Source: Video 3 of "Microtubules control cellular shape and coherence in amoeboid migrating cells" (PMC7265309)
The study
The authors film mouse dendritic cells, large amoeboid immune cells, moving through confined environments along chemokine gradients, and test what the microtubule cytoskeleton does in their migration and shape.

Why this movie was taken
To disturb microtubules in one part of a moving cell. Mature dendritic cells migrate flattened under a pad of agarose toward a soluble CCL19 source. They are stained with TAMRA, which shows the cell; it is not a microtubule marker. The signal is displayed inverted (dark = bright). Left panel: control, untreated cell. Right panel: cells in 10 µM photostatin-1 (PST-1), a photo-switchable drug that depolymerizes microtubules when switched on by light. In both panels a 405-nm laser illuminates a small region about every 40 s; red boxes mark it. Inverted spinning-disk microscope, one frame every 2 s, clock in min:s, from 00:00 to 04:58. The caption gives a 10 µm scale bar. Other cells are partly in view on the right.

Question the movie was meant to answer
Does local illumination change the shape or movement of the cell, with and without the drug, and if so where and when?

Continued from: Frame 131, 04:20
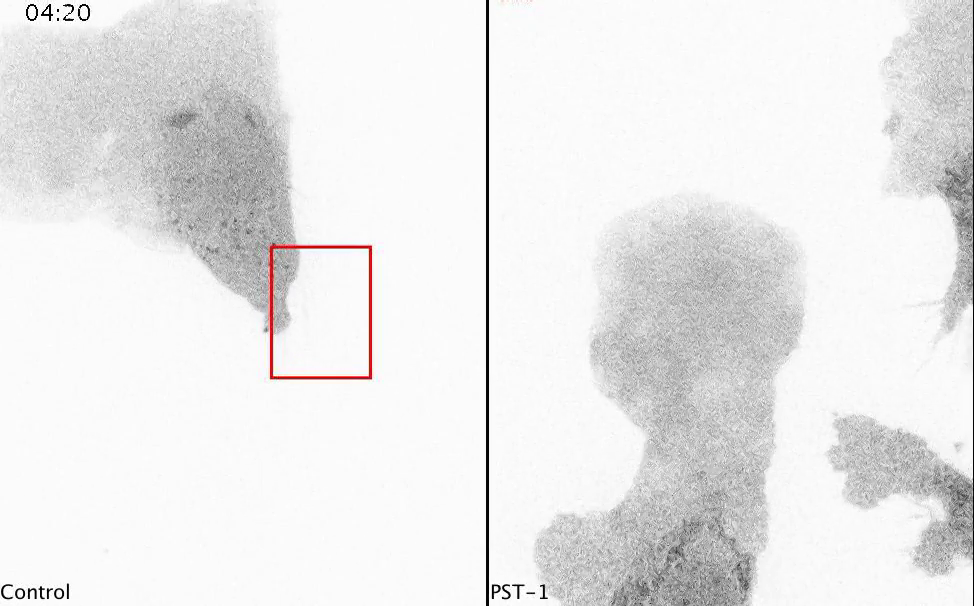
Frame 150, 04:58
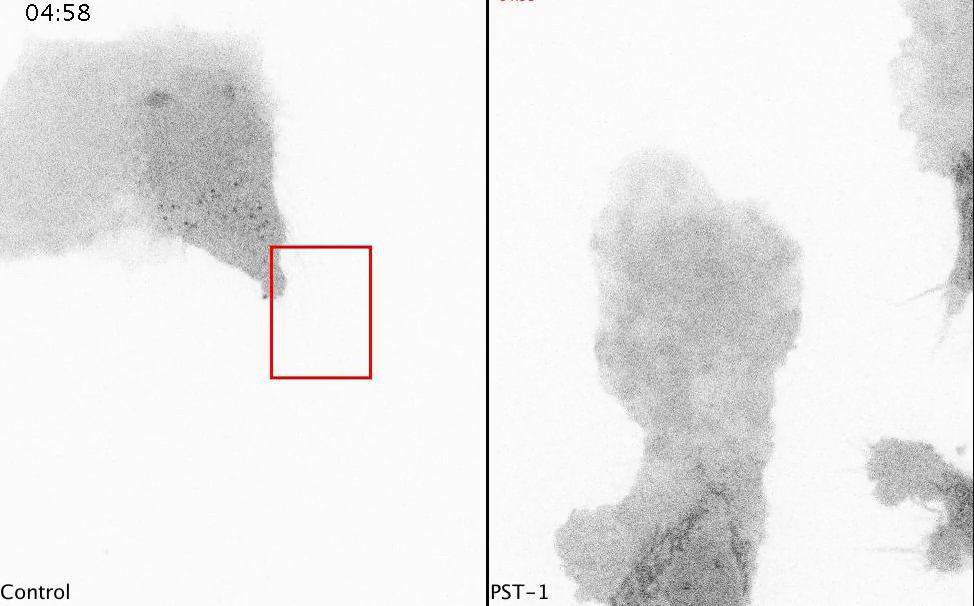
The PST-1 cell refocuses its front although no box marks it. Its smooth lamella advances only slightly at first; from about 04:32 one side bulges out and by 04:58 forms a narrower lobe, while the other side stalls as a shoulder. Actin polymerization has probably become uneven along the edge. This weakens the idea that front splitting needs light on the spot, though active drug may linger or have spread. The new step is shallower than the original cleft, which still has not refilled; the old losing lobe keeps shortening slowly.

The control cell completes its turn. The slit closes early, and the merged or overlapping lamella spreads sideways and somewhat rearward on the unlit side, while the former leading margin withdraws, leaving fine spikes probably representing retraction fibres. Actomyosin probably draws in that margin and the tail, which keeps following despite lying in the box. Light alone thus leaves retraction working, but one cell cannot exclude a light influence on steering.

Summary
Dendritic cells under agarose probably advance by actin polymerization at the front and actomyosin retraction of the rear and losing protrusions; microtubules are thought to coordinate this, partly by holding back GEF-H1–RhoA contractility. Before illumination (00:00–00:38), both cells crawled normally, so unactivated drug did not block migration, but the PST-1 lamella briefly formed a shallow dent at the place later lit. From 00:40, the lit PST-1 edge slowed, and it stood still by about 01:00 while the flanks kept growing. The dent deepened into a notch (01:00–01:16) and then a cleft between two lobes (01:54). One lobe won; the other stalled by 02:32. After the box disappeared at 02:38, the cleft did not refill. Instead, the losing lobe slowly shortened (03:16–04:58), while the winner carried a broad front that became uneven from about 04:32. The control cell grew into its lit region, advanced at a steady pace, bent away from the lit side and pulled its tail forward through the box. By 04:58 it had spread sideways and its former leading margin was withdrawing.

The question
Partly answered. With PST-1, the lit edge advanced at less than half its earlier rate over the first 20 s of illumination, then stopped; a lasting cleft and redirection into one lobe followed (00:40–01:16, 01:54, 02:32). The cell kept migrating. The cleft deepened mainly by flank growth, with little inward movement, so this shows blocked protrusion more clearly than active retraction; the second lobe's slow withdrawal came mostly after the box had gone. The control formed no cleft and kept moving (01:16–04:58), which argues against light alone, although it turned away from the lit side. The dent and slower advance at the same site before the light leave a spontaneous split possible, and a neighbour touching the opposite flank from about 01:20 could have helped steer the cell. One cell per condition and light falling mostly on the control's flank also limit the conclusion. TAMRA cannot show microtubule loss or RhoA activity.

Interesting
1. The split outlasted the marked illumination by over two minutes while the losing lobe shrank. About two minutes of local block may tip front competition, which then sustains itself; but switched PST-1 reverts slowly in the dark in solution (PMC13673699), so lingering drug could also hold the lobe back. Moderate confidence in the persistence, low in the mechanism. Test: film EB3 and myosin while switching PST-1 off with green light after the cleft forms, and place the light on front edges with and without an existing dent.

2. The untreated cell turned away from its lit flank and spread on the other side. This could be ordinary steering or weak 405-nm avoidance. Low confidence. Test: score turning in many cells with light on either flank, at several doses, and in mock-illuminated cells.

3. Short, winding dark threads spread from the neck into the lamella base, then gathered around a pale oval, possibly the nucleus. They may be mitochondria or other organelles repositioned as polarity changes. Confident of the rearrangement, unsure of identity. Test: co-label mitochondria, ER, plasma membrane and nucleus, with and without activated drug.

